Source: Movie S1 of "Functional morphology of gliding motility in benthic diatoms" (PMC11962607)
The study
The authors compare how five biofilm-forming diatom species move on surfaces. Diatoms have a rigid silica wall and no appendages; movement depends on the raphe, a slit in the wall. The authors track single cells and relate their paths to raphe shape.

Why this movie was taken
It is the sample recording for one species, Cylindrotheca closterium (strain DCG 0980), which has a needle-shaped body with a raphe spiralling along it. Cells were grown in chamber slides until a biofilm formed (7 to 9 days) and filmed without added stimuli on an inverted light microscope under white LED light, at 1 frame per second for 10 min; playback is 50X. Cells appear bright on a dark background; no fluorescent marker is described for this assay. An early frame shows a wide field with the species name and a large picture of a single cell overlaid (scale bar 100 µm); the last is a closer view with a magenta line, probably a tracked cell's path. The printed clock is in seconds; it may restart between views.

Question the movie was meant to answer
How do individual cells of this species move over the surface, and what paths do they follow?

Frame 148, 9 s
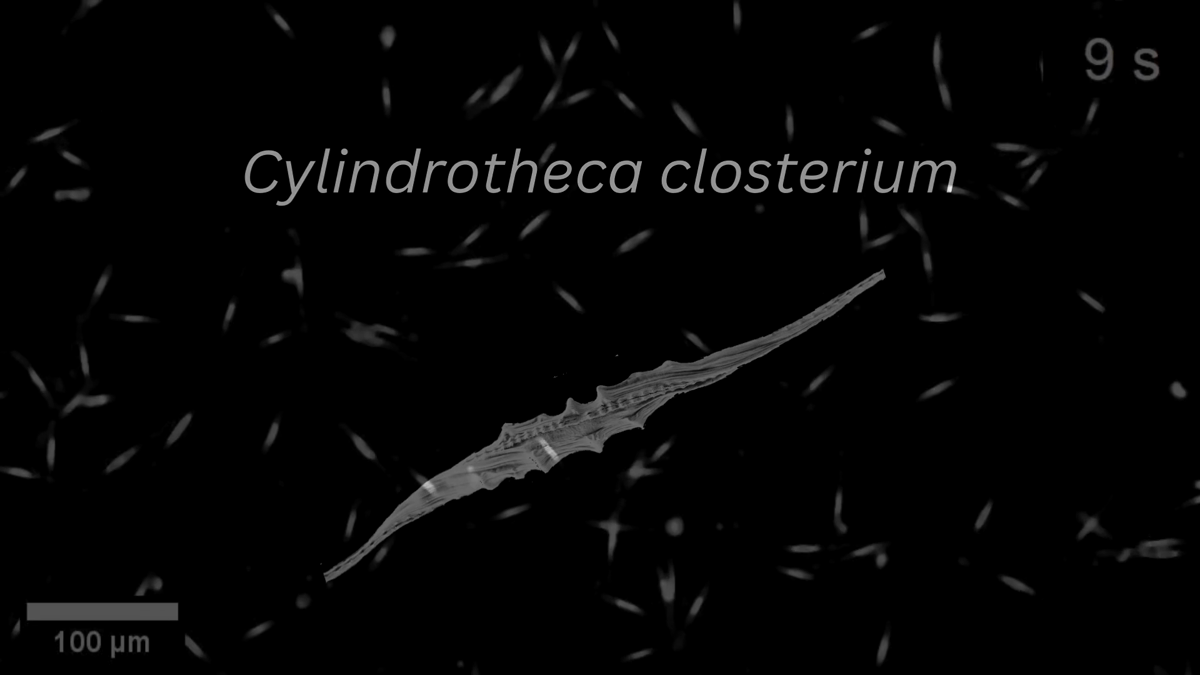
Each Cylindrotheca closterium cell is a self-propelled needle: a lightly silicified wall encloses the protoplast, and a raphe slit winds along its length. In the enlarged overlay, probably an electron micrograph, a row of small bars or gaps running obliquely along the body likely marks the fibulae bridging the raphe; the ragged margins may reflect thin wall collapsing during preparation. From work on other raphid diatoms, actin bundles lie beneath the raphe, and myosin is thought to pull on adhesive mucilage secreted through it [PMC11420354]. Strands stuck to the substrate then turn that force into gliding, and the cell can reverse without turning around. Because this raphe spirals, the contact point should shift around the cell as it advances, perhaps coupling gliding to rolling or curved paths. The movie tests which paths result.

At 9 s, the biofilm is a sparse population, with most cells lying alone and pointing in no common direction, so no shared alignment is evident. A few cells touch or cross, where collisions or adhesion could affect motion. The visible spindles span roughly 15–25 µm, probably mainly the plastid-bearing middle, with the thin tips fading out. A single frame cannot show which cells are gliding.

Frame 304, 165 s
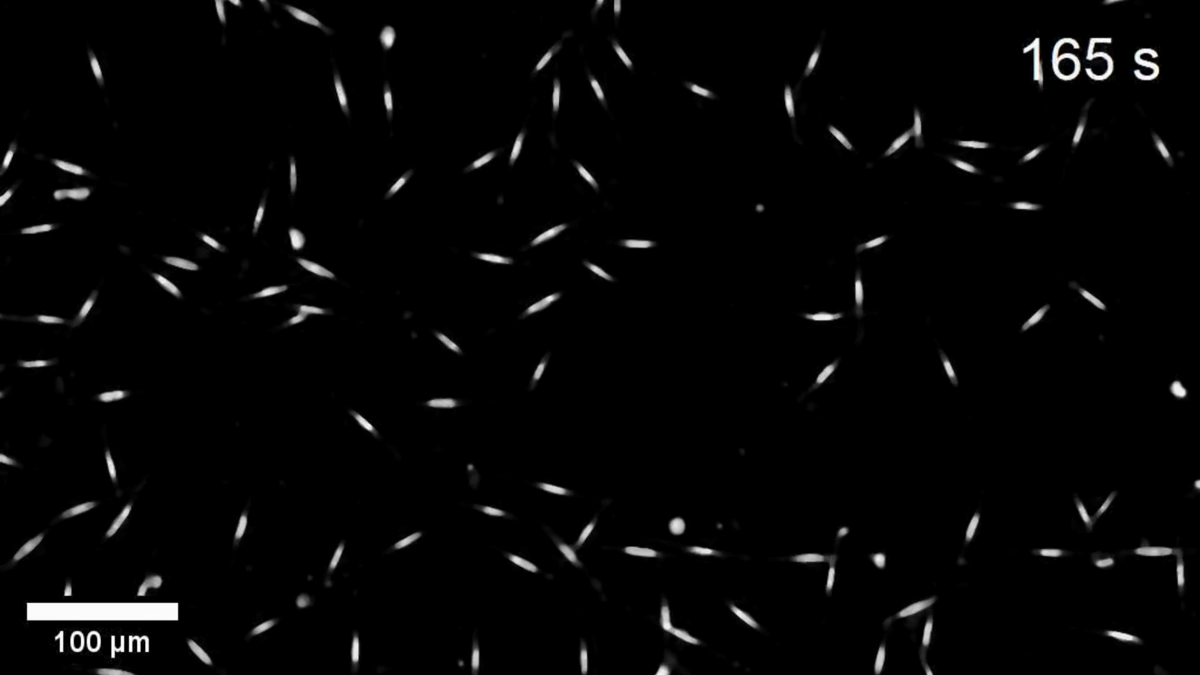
The cells are gliding independently along their long axes, each driven by its own raphe motor, but the population as a whole is slowing. The average cell's net speed falls from about 0.6 µm/s at 36–66 s to 0.3 µm/s by 126–156 s, and cells moving faster than 0.3 µm/s drop from about three quarters to two fifths. A fading response to the start of illumination or to handling could explain this, but nothing here reports the cause.

Cells still differ widely. Near mid-field, one crosses open surface for about 100 µm and another, heading elsewhere, for about 130 µm between 36 and 165 s; the first slows after about 87 s while the second speeds up. The longest runner covers nearly 240 µm from 69 to 168 s, about 2.4 µm/s. Rounded bodies nearby stay fixed, so neither drift nor flow explains these persistent runs in different directions.

The paths are nearly straight or gently bowed, so the spiral raphe does not force tight curves at this scale; rolling is unresolved. Cells that crossed and touched later separate, so contacts can be transient.

Two cells glide about 55 and 85 µm into a row of aligned cells, ending nearly on its line. A mucilage trail or surface groove might guide them, though chance alignment is possible.

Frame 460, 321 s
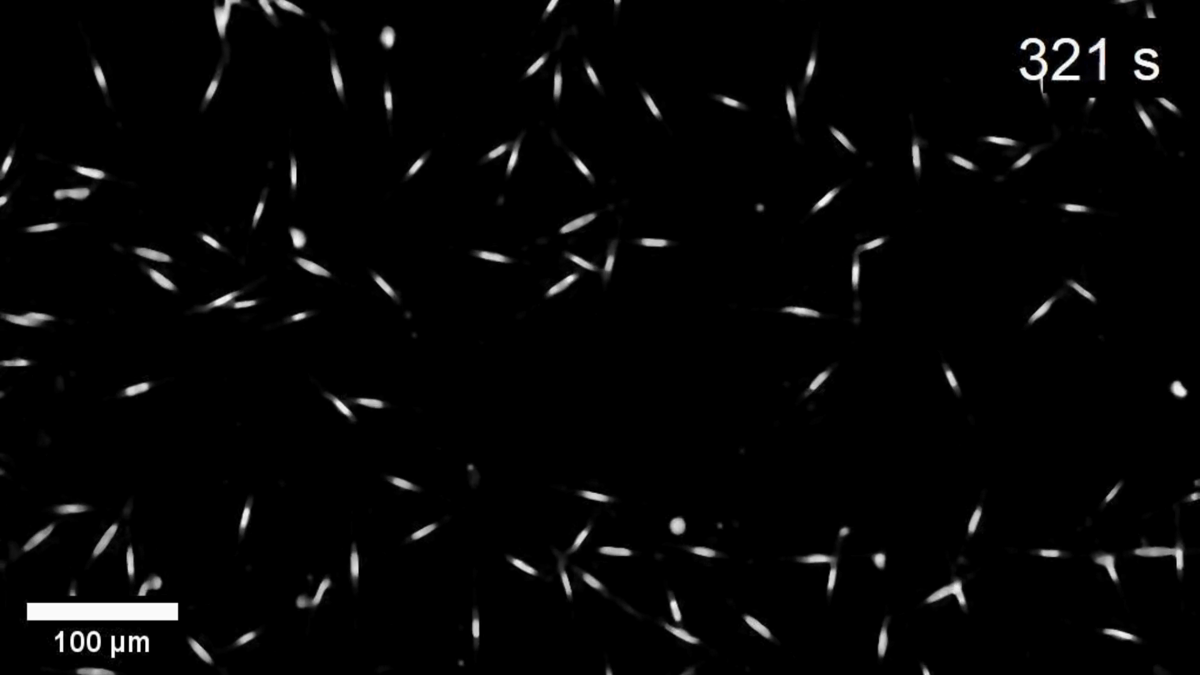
The cells switch gliding direction without turning their bodies. Left of centre, one needle runs about 90 µm from 165 s, two thirds of it in the first 18 s at about 3.5 µm/s, sliding past a neighbour's tip on the way. It stalls, turns back near 252 s and covers nearly 80 µm by 294 s, peaking above 2.5 µm/s, then reverses again. Its paths nearly retrace one line. Its neighbour shuttles over 10–30 µm. Such rapid switching suggests a change in which oppositely directed raphe motors win traction, though the motors are unseen. Repeated reversal would keep cells searching a small patch.

Contact alone does not force reversal: in the lower-left biofilm, another cell touches its neighbour around 216 s, slides past and continues in the same direction, covering about 60 µm by 321 s. It slows near the end, while the neighbour only shifts back and forth.

Most other cells are now much quieter. By 216–246 s the average net speed is about 0.2 µm/s, and only about a fifth of cells exceed 0.3 µm/s, so the early activity has died down. The aligned row also barely moves, apart from one cell advancing about 17 µm along it, so it mostly retains the cells that entered.

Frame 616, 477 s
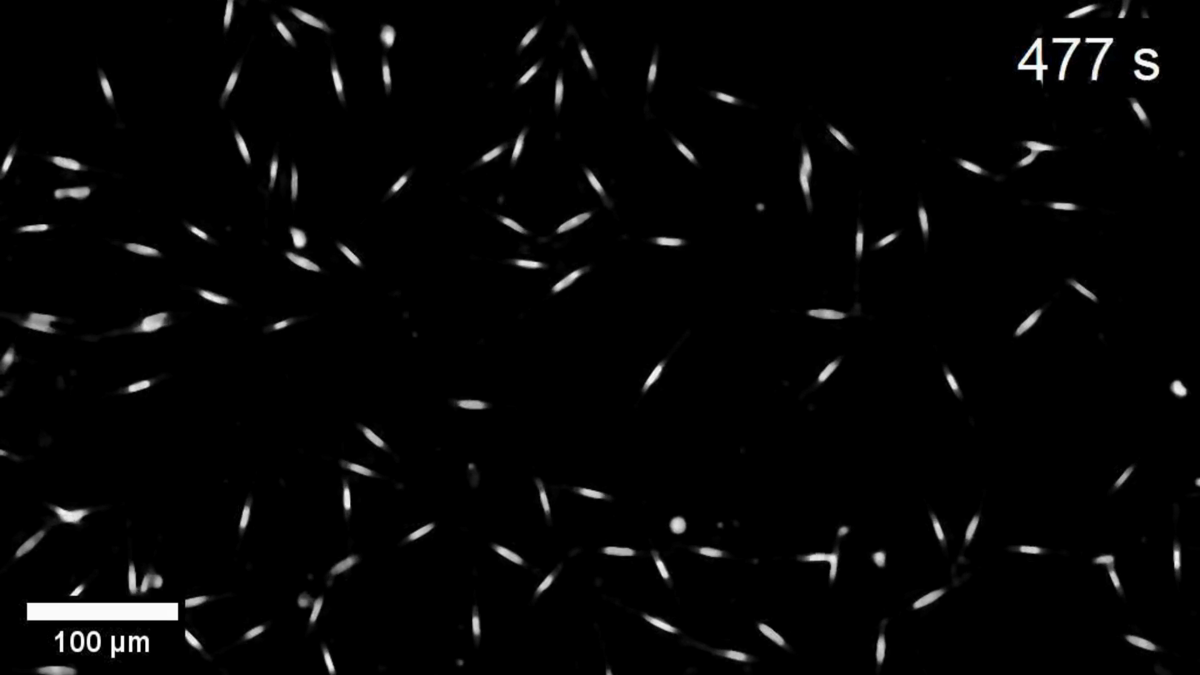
Contacts end differently for different cells, probably depending on how mucilage adhesion and each cell's raphe traction balance. Left of centre, one needle glides about 15 µm into its neighbour by 348 s, backs off and travels about 75 µm away by 477 s, with a long near-stall from about 408 to 455 s in the middle. The neighbour shuttles along its own axis, retreating about 30 µm between 399 and 426 s before advancing again. Contact might have triggered the first reversal, but the neighbour's later one happens with no cell touching it.

Farther left, three converging cells rearrange: two slide side by side by 426 s and still overlap at 477 s. This doublet formed by gliding, not division, though whether shared mucilage holds it is a guess.

Another cell crosses open surface for about 60 µm from 426 to 477 s, at roughly 1.2 µm/s on a nearly straight path. Long runs and local shuttling therefore coexist, while the aligned row still mostly retains its cells.

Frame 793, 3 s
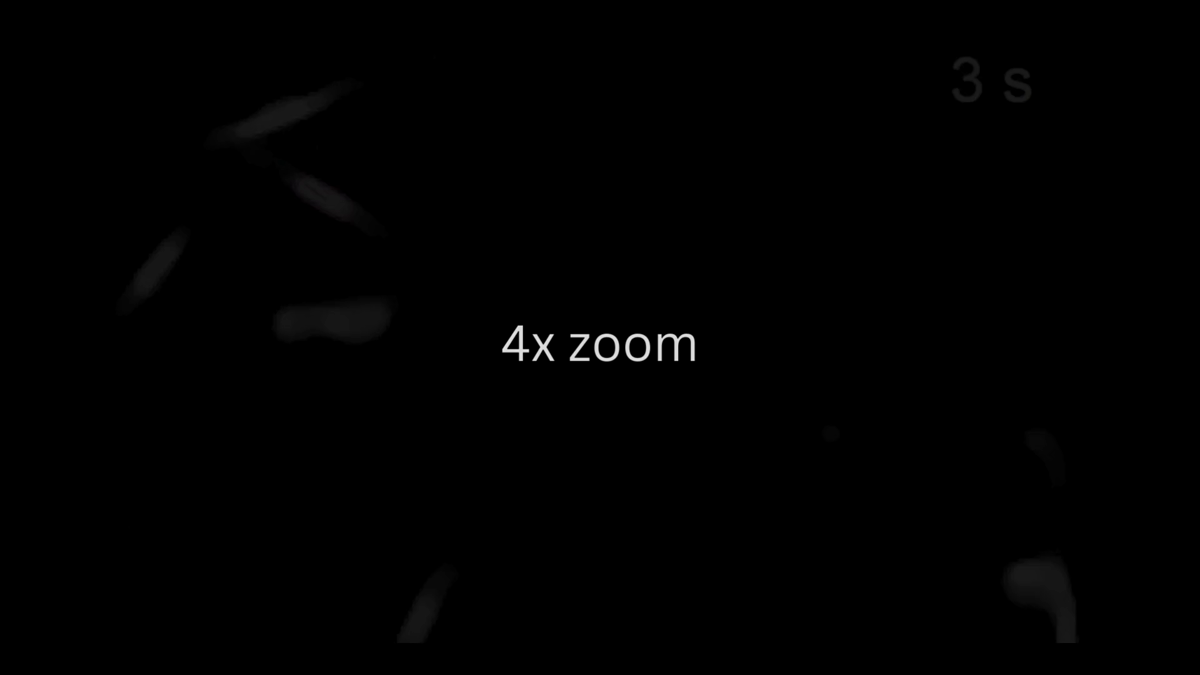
The cells keep their contacts temporary, and raphe traction pulls touching needles apart again. At the left edge, overlapping cells slide apart by 537–567 s. One pair moves out along a shared line until its centres lie about 35 µm apart at 567 s, as expected if each cell pulls along its own axis. This weakens my guess that shared mucilage holds such doublets together for long, though brief adhesion remains possible.

Left of centre, one needle creeps about 14 µm between 477 and 507 s to overlap a neighbour. It then passes it and runs roughly 130 µm, almost straight, by 594 s, averaging about 1.5 µm/s. It ends close beside a nearly stationary cell. The acceleration after the crossing suggests that traction changed, perhaps because adhesive strands let go or fewer opposed them. Another cell, which has left the doublet, passes over a small stationary neighbour without stopping and covers about 160 µm from 477 to 552 s, at roughly 2.2 µm/s.

The view then switches to an enlargement, with the clock restarted: the same recording replayed for the left part of the field, with one cell outlined. The cells are only fading in at 3 s, so this frame shows no new gliding.

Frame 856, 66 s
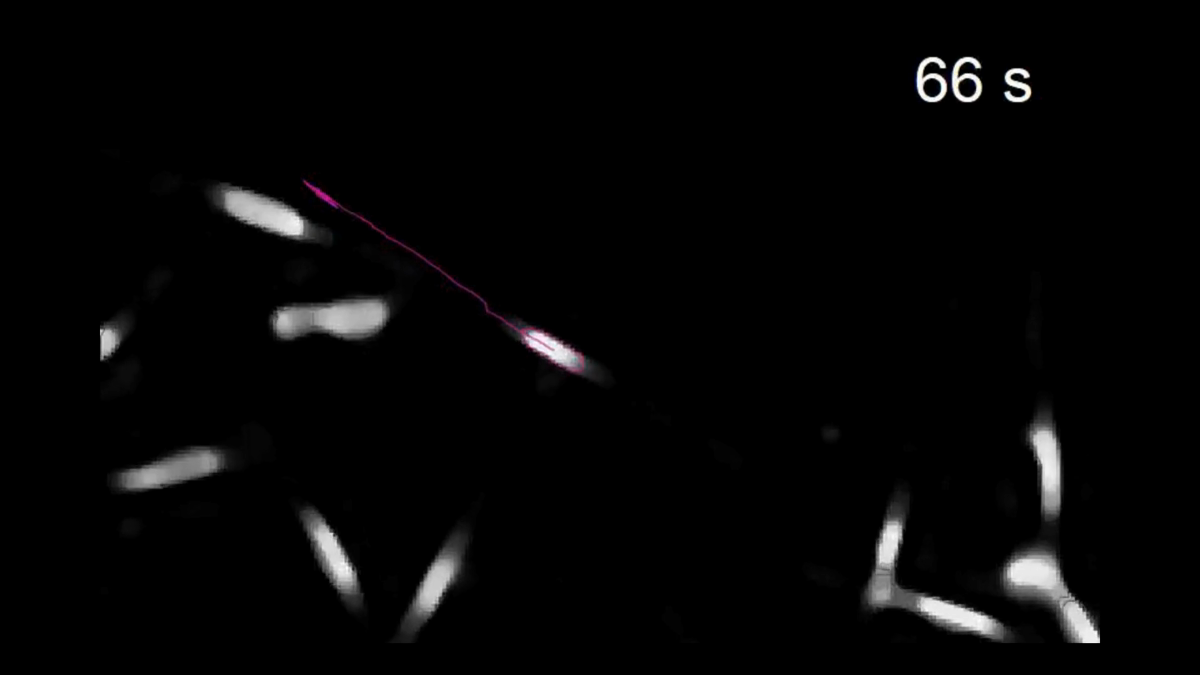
The outlined cell first backs up, then reverses its gliding and makes a long run, keeping its body axis in line with the path throughout. It retreats slightly between 12 and 24 s, goes back over that ground by 36 s, and by 66 s has run about four visible body lengths from its turning point. It advances roughly twice as fast after 45 s as in the preceding interval, probably because traction shifted toward one raphe direction or opposing adhesion weakened. The track is nearly straight; its small kink could be a pivot or roll, or a jump in the outlined centre, so it is not clear evidence of spiral-raphe steering.

A second cell cuts across the track behind it at 54 s and has probably reached the lower neighbours by 66 s. If it is the same cell, it moved about three times faster than the tracked one and passed two bodies without being held. The dumbbell-shaped body stays fixed, arguing against drift.

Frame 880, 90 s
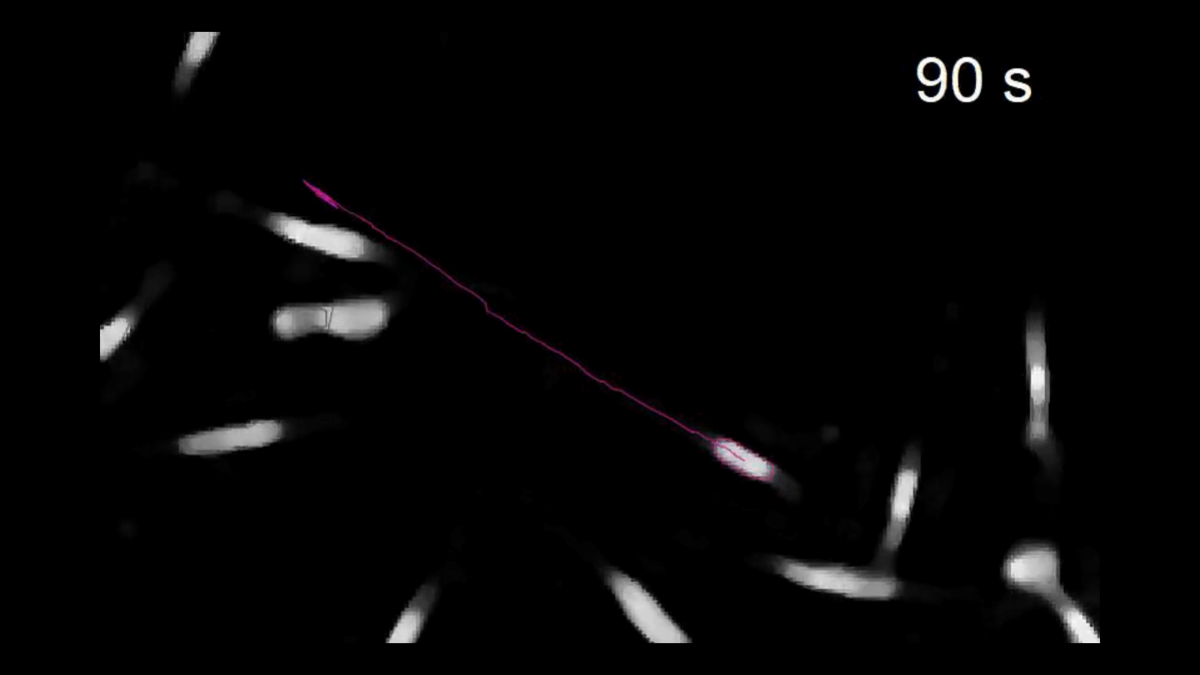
The tracked cell keeps gliding in the same direction but loses pace, as if net raphe traction drops or more strands resist release. It covers about three visible body lengths in 24 s, then from about 78 s advances at roughly half its preceding speed, without reversing. Its visible body has not reached the neighbours ahead, so an obvious collision is not the cause, though its faint tips could already touch something. The path has turned only about 5° from its heading before the kink, consistent with a stiff needle pulled along its axis.

Ahead, one cell slides lengthwise past its neighbour's tip, while that neighbour shifts only slightly along its own axis, so touching does not lock them together. Its apparent broadening and narrowing could reflect rolling, but overlap makes that uncertain. The right-edge and upper-left cells speed up after 81 s, just as the tracked cell is slow, so speed is set cell by cell. The dumbbell-shaped body still does not move.

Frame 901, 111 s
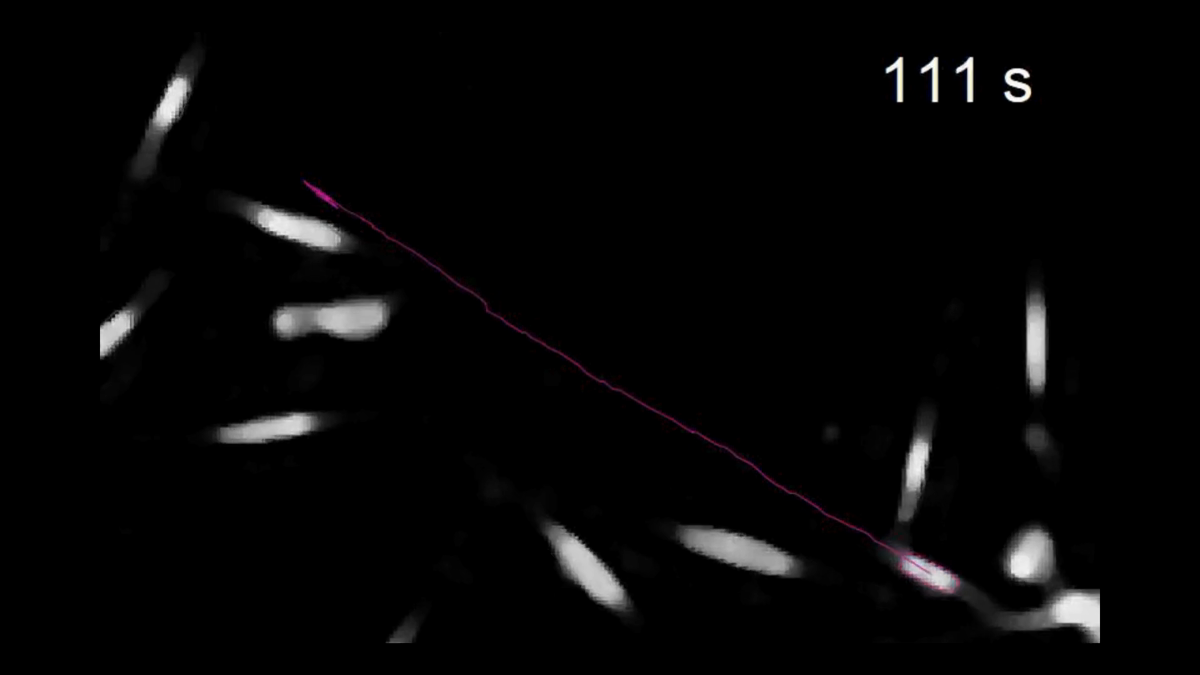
The tracked cell speeds up again without reversing, so its slowdown before 90 s was a temporary loss of net raphe traction. It covers about three visible body lengths in 21 s, quickest from about 96 to 105 s. Its body meets the tip of the upright neighbour at 102 s and slides past by 105 s, then its pace roughly halves. That drag could come from mucilage at the crossing, or from its front tip, which by 111 s appears to reach the cells ahead. Its heading barely changes.

The upright cell backs away along its own axis mainly before the bodies meet, then nearly stops, so body contact did not start its retreat. The broad cell below keeps gliding in its earlier direction for about one of its own visible lengths, passing clear of the upright cell. It still narrows, then broadens abruptly between 105 and 108 s while separated from other cells, from about 4.7 to 6.1 µm wide, so overlap is not the cause. This strengthens the case for rolling around the long axis, as a spiral raphe might produce, though focus changes remain possible.

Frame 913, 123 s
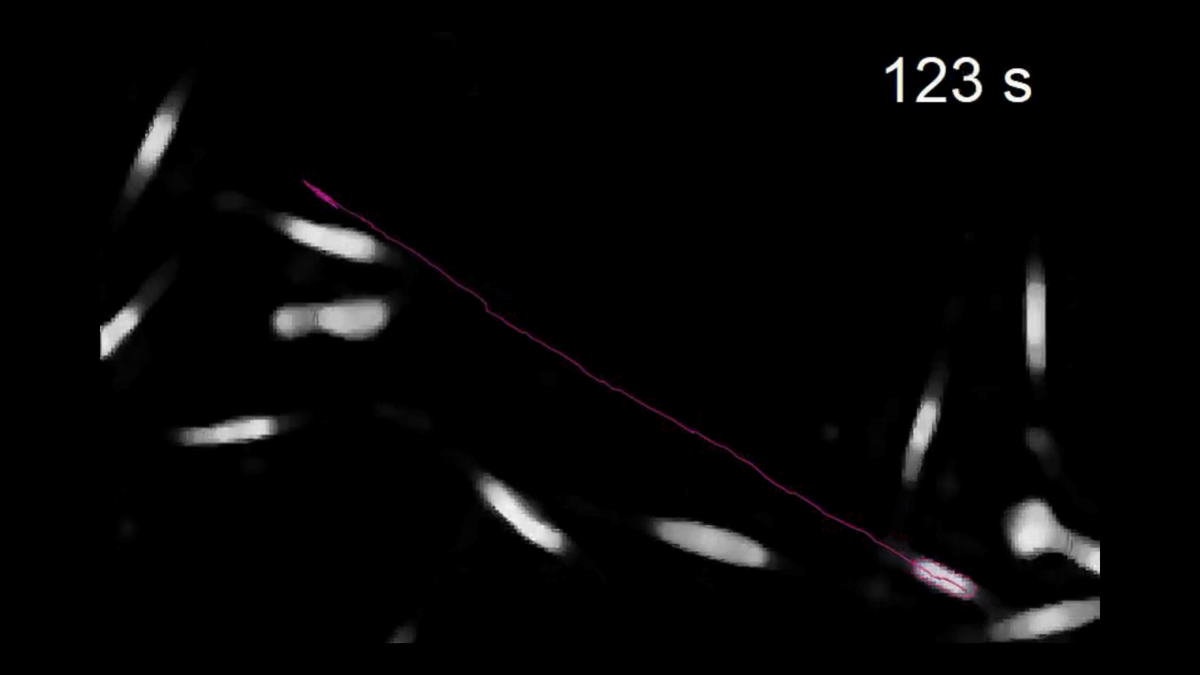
The tracked cell ends its long run by reversing, its first clear reversal since the turning point near 24 s. It creeps forward until 117 s, lurches about a third of a visible body length by 120 s, then backs up nearly as far by 123 s without turning its body. Meanwhile a neighbour glides in from the edge of the view and lies across its front tip by 120 s. Contact could have opposed forward pull until oppositely directed raphe traction won, or adhesive strands might have stretched and recoiled. The timing cannot separate these from a spontaneous switch.

The upright neighbour resumes its retreat, mostly from 117 to 120 s, after its earlier pause.

A second lower cell, beyond the broad one, glides until about 120 s and is nearly still by 123 s. It narrows abruptly between 117 and 120 s while isolated, from about 6.3 to 5.2 µm, which again suggests rolling; the broad cell nearby does not narrow. Because this comes as gliding fades, roll may not be tightly coupled to distance travelled. The dumbbell-shaped body remains fixed.

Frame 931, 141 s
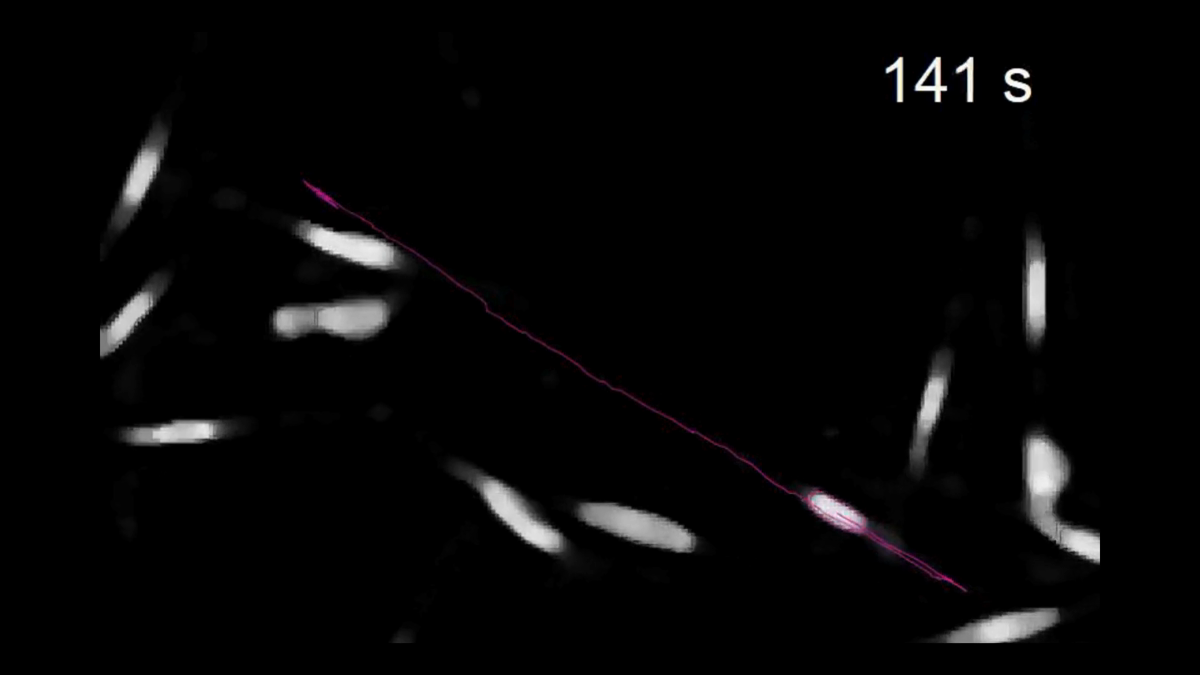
The tracked cell turns its reversal into a real return run, backing about two visible body lengths without turning its body. Stretched strands recoiling might have started this, but could hardly sustain it, so oppositely directed raphe traction has probably taken over. Its path lies close beside the outbound one, as expected for a stiff needle pulled along its axis, perhaps helped by its own mucilage trail.

The cell barely moves until 126 s, runs until 132 s, almost stops by 135 s, then accelerates again. During the pause its body lies against the faint tip of the upright neighbour; adhesion there is a plausible brake, though a spontaneous loss of traction fits too.

The broad cell below the track glides about two-thirds of its visible length without clearly narrowing, so any roll is not obviously locked to distance. At the right edge, a knob-ended body bends abruptly between 138 and 141 s, perhaps a cell or mucilage-bound aggregate being pulled by another.

